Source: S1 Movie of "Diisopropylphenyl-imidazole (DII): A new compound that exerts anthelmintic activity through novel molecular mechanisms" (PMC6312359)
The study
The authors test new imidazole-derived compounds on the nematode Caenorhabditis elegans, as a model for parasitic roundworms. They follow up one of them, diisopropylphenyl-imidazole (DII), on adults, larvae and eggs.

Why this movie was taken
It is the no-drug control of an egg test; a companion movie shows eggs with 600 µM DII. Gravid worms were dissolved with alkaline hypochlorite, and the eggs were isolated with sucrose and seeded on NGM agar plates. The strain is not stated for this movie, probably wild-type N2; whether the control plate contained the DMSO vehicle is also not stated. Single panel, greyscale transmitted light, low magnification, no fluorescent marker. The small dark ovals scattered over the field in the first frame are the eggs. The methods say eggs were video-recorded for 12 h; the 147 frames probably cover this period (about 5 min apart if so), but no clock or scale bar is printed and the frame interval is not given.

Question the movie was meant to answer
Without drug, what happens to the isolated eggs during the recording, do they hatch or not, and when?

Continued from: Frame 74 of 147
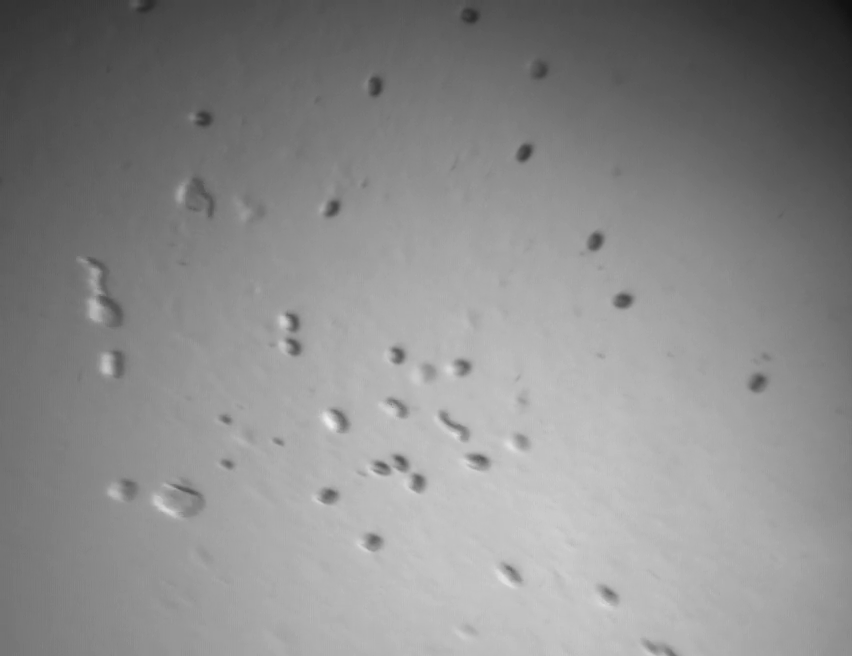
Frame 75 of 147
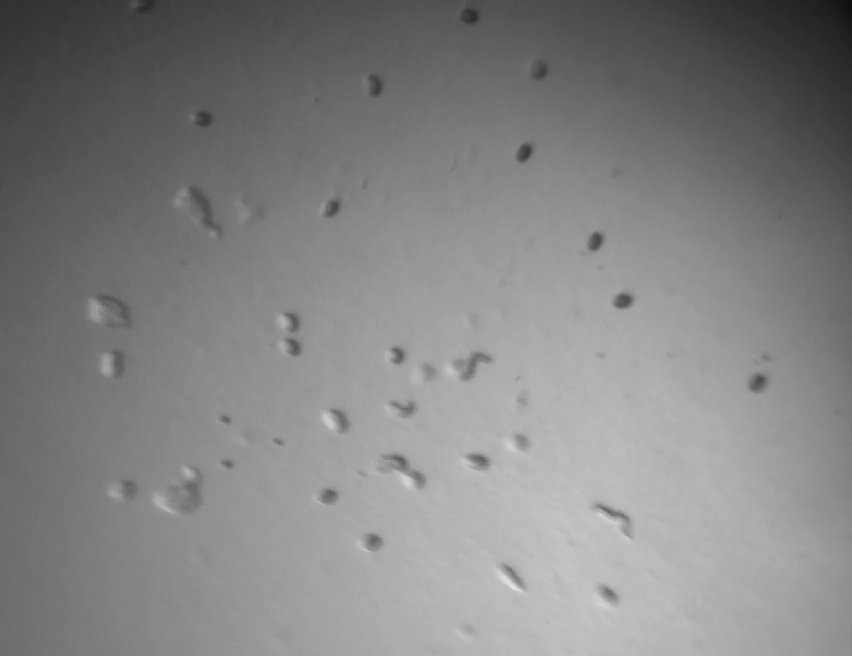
The hatched L1s are moving actively, and more embryos are probably leaving their shells. The larva beside the central eggs has gone from its place. One sharply bent body now lies against the egg beside the ghost-like patch, and another lies on bare agar farther to the lower right, while the one at the bottom edge has disappeared from view. With probable minutes between frames, I cannot say which larva went where, but such moves and bends need working body-wall muscle.

The larva on the site of the egg just above the central group is now kinked into a V, another posture of a body that has kept changing shape there. Within this single frame the central group's upper two eggs, compact until now, merge into a longer, striped mass touching the third. At least one of them is probably hatching, though a visiting larva held in the eggs' liquid film could add to the mass, so I would not fix the count. At the left edge the projecting body has withdrawn or left, while at the upper-left pair one now reaches out.

Most isolated embryos keep their compact shape, so hatching remains staggered.

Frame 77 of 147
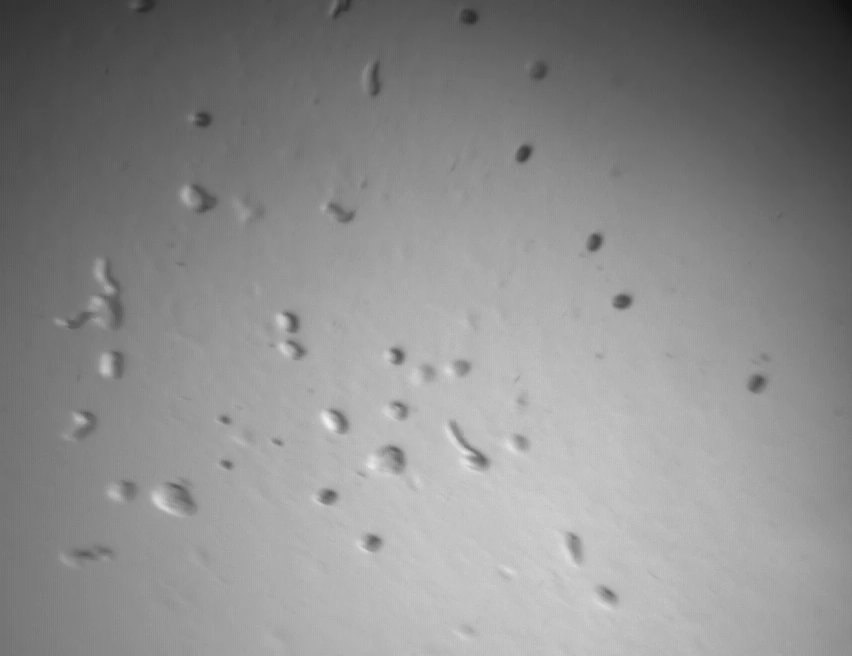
Two isolated embryos in the upper part of the field have probably hatched. The one nearest the top went from a compact oval to an irregular shape with a tip, and is now a slender, gently curved body. The one below it lengthened and then bent. Each changed step by step at its own site with no larva seen approaching, so emergence fits better than a visit, though no empty shells can be made out there.

The L1s also move between eggs. The bent larva has left the egg beside the ghost-like patch, which stays whole and in place but is now clearly fainter. A passing larva can therefore change how an unhatched egg looks, probably by redrawing its liquid film. The body on the site of the egg above the central group stretches out at frame 76 and is rolled up again now, as a larva that can coil back to egg size would be. Of the three central eggs, the third has become a faint mark, perhaps an empty shell, beside a rounded mass where the other two lay.

Larvae have probably left the lower-left clump, now smoother, since free bodies lie on the agar nearby. Most right-hand embryos stay compact, so hatching continues unevenly, a little over six hours in at 5 minutes per frame.

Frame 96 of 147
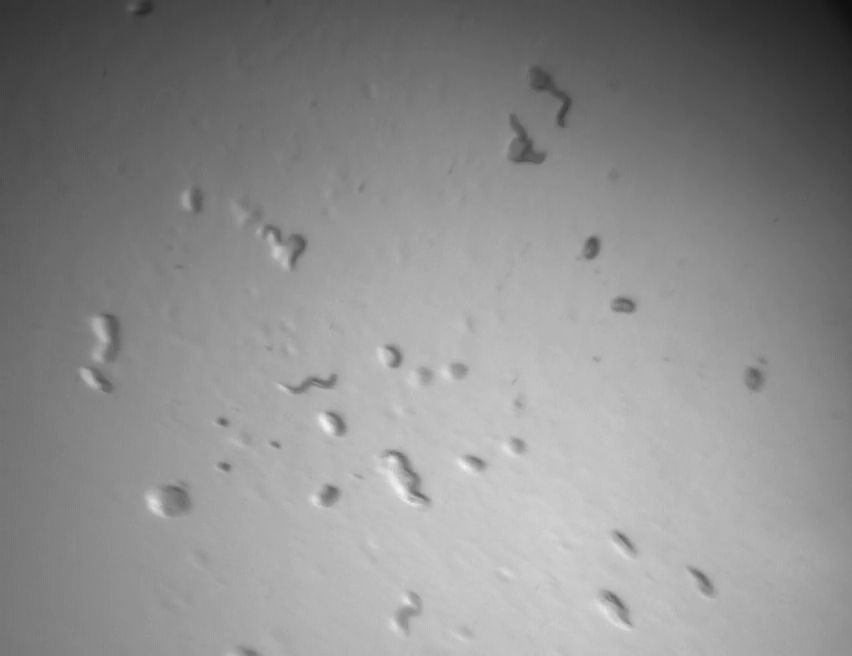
Hatching is now in full swing, with embryos that stayed compact for hours leaving their shells in quick succession. The central-left pair merges at frame 80, then shows a ring-like coil and projecting bodies, and by frame 90 its place is empty apart from faint marks, probably discarded shells. The single upper-left embryo is an elongated body at frame 85 and gone by 89. The lowest single egg, below the central group, opens into a V at frame 83 and has left by about 90. Two upper-right ovals have given way to bent or protruding bodies by frame 90, probably with visiting larvae among them. The embryo farthest right lengthens and bends at frames 93 to 95, with no larva touching it beforehand, and a neighbour opens at 95 to 96 into a longer body with a pale centre. The larva on the site just above the central group has also left, leaving a faint mark.

Not every vanished egg is a hatch: the single one beside the lower-left clump shifts at frame 82 and is gone by 83 without a mark, so it may have been drawn into the clump.

The L1s crawl well: one now shows a full S-shaped wave on bare agar, which requires alternating contraction of dorsal and ventral body-wall muscle. Others coil against eggs or each other, probably held by surface tension. Several ovals remain. At 5 minutes per frame, this is about eight hours in.

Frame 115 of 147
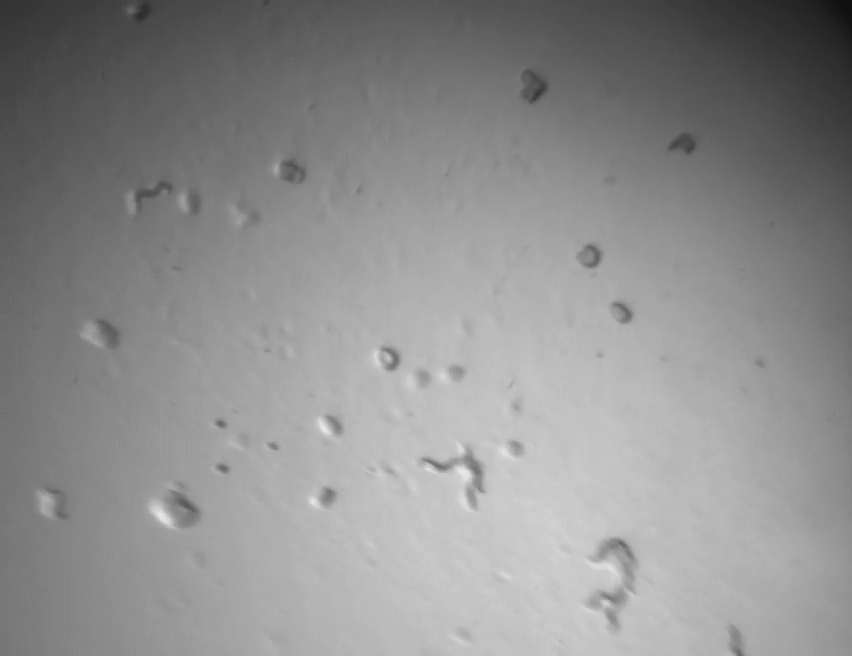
Hatching continues, but the plate is now dominated by larvae crawling and gathering, about nine and a half hours in at 5 minutes per frame. The embryo farthest right, already deformed, is a coil at frame 97, stretches out at 100 to 101 and leaves only faint marks by 102, so it hatched. One upper-right oval turns abruptly at frame 103 into a ring with a body reaching from it, probably another hatch. By frame 105 the mass of larvae where the central group lay has also broken up, leaving faint marks that are probably three shells.

The L1s cross bare agar in repeated body waves. A few pause: the slim, egg-like body at the lower right is a larva that crawled there by frame 93 and lay straight and still until about 110, before others met it. Several larvae lie side by side in a striped bundle that moves between frames. A shared water film probably holds them together while their muscles keep working, and larvae leave the left-edge mass, which is a smooth oval from frame 107.

The slim oval right of the central group's old place disappears under larvae from about frame 111, so its fate is unclear. Around ten ovals remain, including pale ones near the centre that have barely changed; these could be younger embryos or dead ones. The ring near the centre could be a coiled larva or an upended egg.

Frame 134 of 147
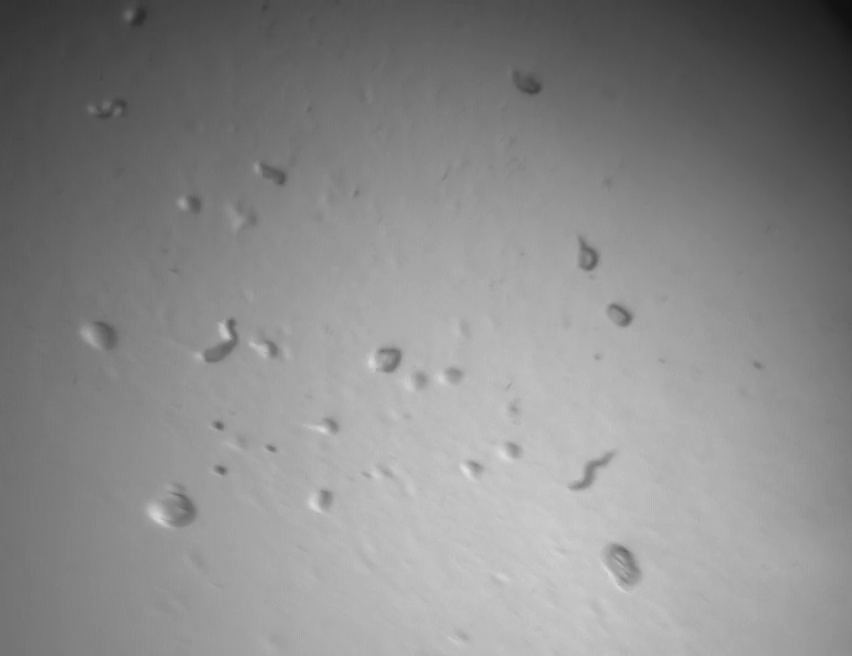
Hatching has slowed to perhaps one or two exits, while the L1s already free keep roaming, about eleven hours in at 5 minutes per frame. The slim oval right of the old central group is hidden by larvae until frame 116, shows only small faint marks at 117 and is a pale lump from 121, so it may have hatched, though the larvae could instead have disturbed its film. The oval left after the central-left eggs merged changes too: a larva touches it at frame 128, it is a rounded coil at 129 to 130, and from 131 a smaller remnant with a thin, pale tail. A coiled larva may have left it, or the visitor may have carried away its film.

The central ring is met by visiting larvae at frames 126 to 132 and remains a ring afterwards, so its nature stays open. The right-hand ring has kept a tapered projection since about frame 120, perhaps a larva held in its film.

The smooth oval at the left edge and the lower-left bundle stay put, and the lower-left one shows no body reaching out now. Larvae there may be trapped by surface tension, resting or dead. At the lower right all three egg places of the row are empty, and the rounded body nearby is a bundle of larvae. About eight ovals remain, late or dead.

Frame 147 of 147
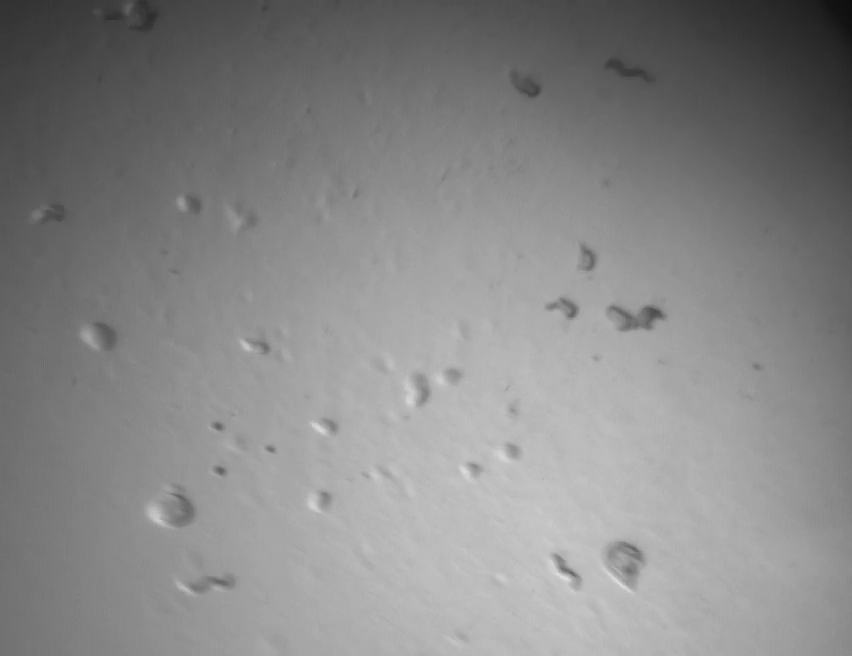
Hatching has all but stopped by the end of the recording: I see no clear new exit from a compact egg, while the free L1s keep crawling. The central ring is gone from its place by frame 139, leaving a faint mark, and extended larvae then lie beside the nearby pale pair. This supports a coiled larva that uncurled and left, and a lumpy body now hugs one member of that pair. The lower-right bundle loosens, has a larva reaching out of it at frame 141 and is a rounded coil again by 147, so larvae join and leave the shared film, whereas the lower-left bundle stays put.

The remnant below and left of the pale pair has lost its tail and looks like a slim oval, so whether a larva left it is uncertain. About eight ovals remain, late or dead, or holding a still larva. Without drug, then, most of the roughly three dozen embryos hatched: about two dozen of their original places are now empty or hold only faint marks. Exits ran from a little over four hours and mainly between about five and eight and a half, at 5 minutes per frame.

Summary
Each C. elegans embryo builds a larva from maternal yolk inside a protective eggshell, then leaves as an L1 once its muscles and nerves work. All times assume 5 minutes per frame. For a little over four hours, roughly three dozen embryos stayed enclosed. Development inside the shells could not be resolved, so their viability only became clear at hatching. At frame 52 (over 4 h), one embryo of the left-edge group opened into a V-shaped body and left, the first probable hatch. Between frames 58 and 64 (about 5 h), three more embryos, in the lower-right row and on the left, turned into bending bodies. Exits then followed in quick succession until about frame 103 (8.5 h), the upper-right and far-right embryos among the last. The L1s bent, coiled and crawled in body waves, showing working neuromuscular control, and gathered in what were probably shared liquid films; at least one lay still for more than an hour before moving on. Exits then became rare. At frame 147 (about 12 h), larvae were still active, about two dozen egg places were empty or held only faint marks, and about eight egg-like ovals remained. This staggering fits the mixed ages that bleaching releases.

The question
Yes, without drug most isolated embryos hatch during the recording, and their larvae are mobile. Hatching begins a little over four hours in and falls mainly between about five and eight and a half. The movie answers whether they hatch clearly, but when and how many only partly. Frames 1–51 show no hatch; frames 52–64 establish hatching; frames 67–103 show most exits; frame 147 shows larvae and the leftover ovals. Clock times depend on the assumed interval. Clumps, visiting larvae and unresolved empty shells prevent an exact fraction, and the unhatched ovals could be young, dead or occupied. As strain and vehicle are unstated, it is a baseline for DII, not proof of DII's effect; crawling larvae also appear in the companion DII movie.

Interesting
First, three embryos abruptly broadened early (frames 13–14, 19–20 and 44–45) without hatching then, and others did so later. The first remains as a pale oval at frame 147, while the other two lose their original form. It also faded at once when a larva touched it at frame 75, without hatching, so a redrawn liquid film is the likeliest cause, with tilting possible and shell or permeability-barrier damage less likely. Higher magnification with a dye that intact barriers exclude would distinguish them.

Second, five embryos along the upper and far right stayed compact at frame 77 and changed only at about frames 87–103, whereas the lower-right row was among the first. I am moderately sure of the pattern but not its cause: chance age differences, or local moisture or temperature. Replicate plates of age-matched embryos, with temperature mapped, would test this.

Third, L1s gathered into rounded bundles, some exchanging members while the lower-left one persisted. Gathering is clear and capillary trapping is probable. Social aggregation of starved L1s is unlikely here: in other work it needs two or more days of starvation, and larvae disperse during the first day after hatching (PMC4445038). Varying surface wetness, and comparing live larvae with immobilised ones, would test the capillary explanation.

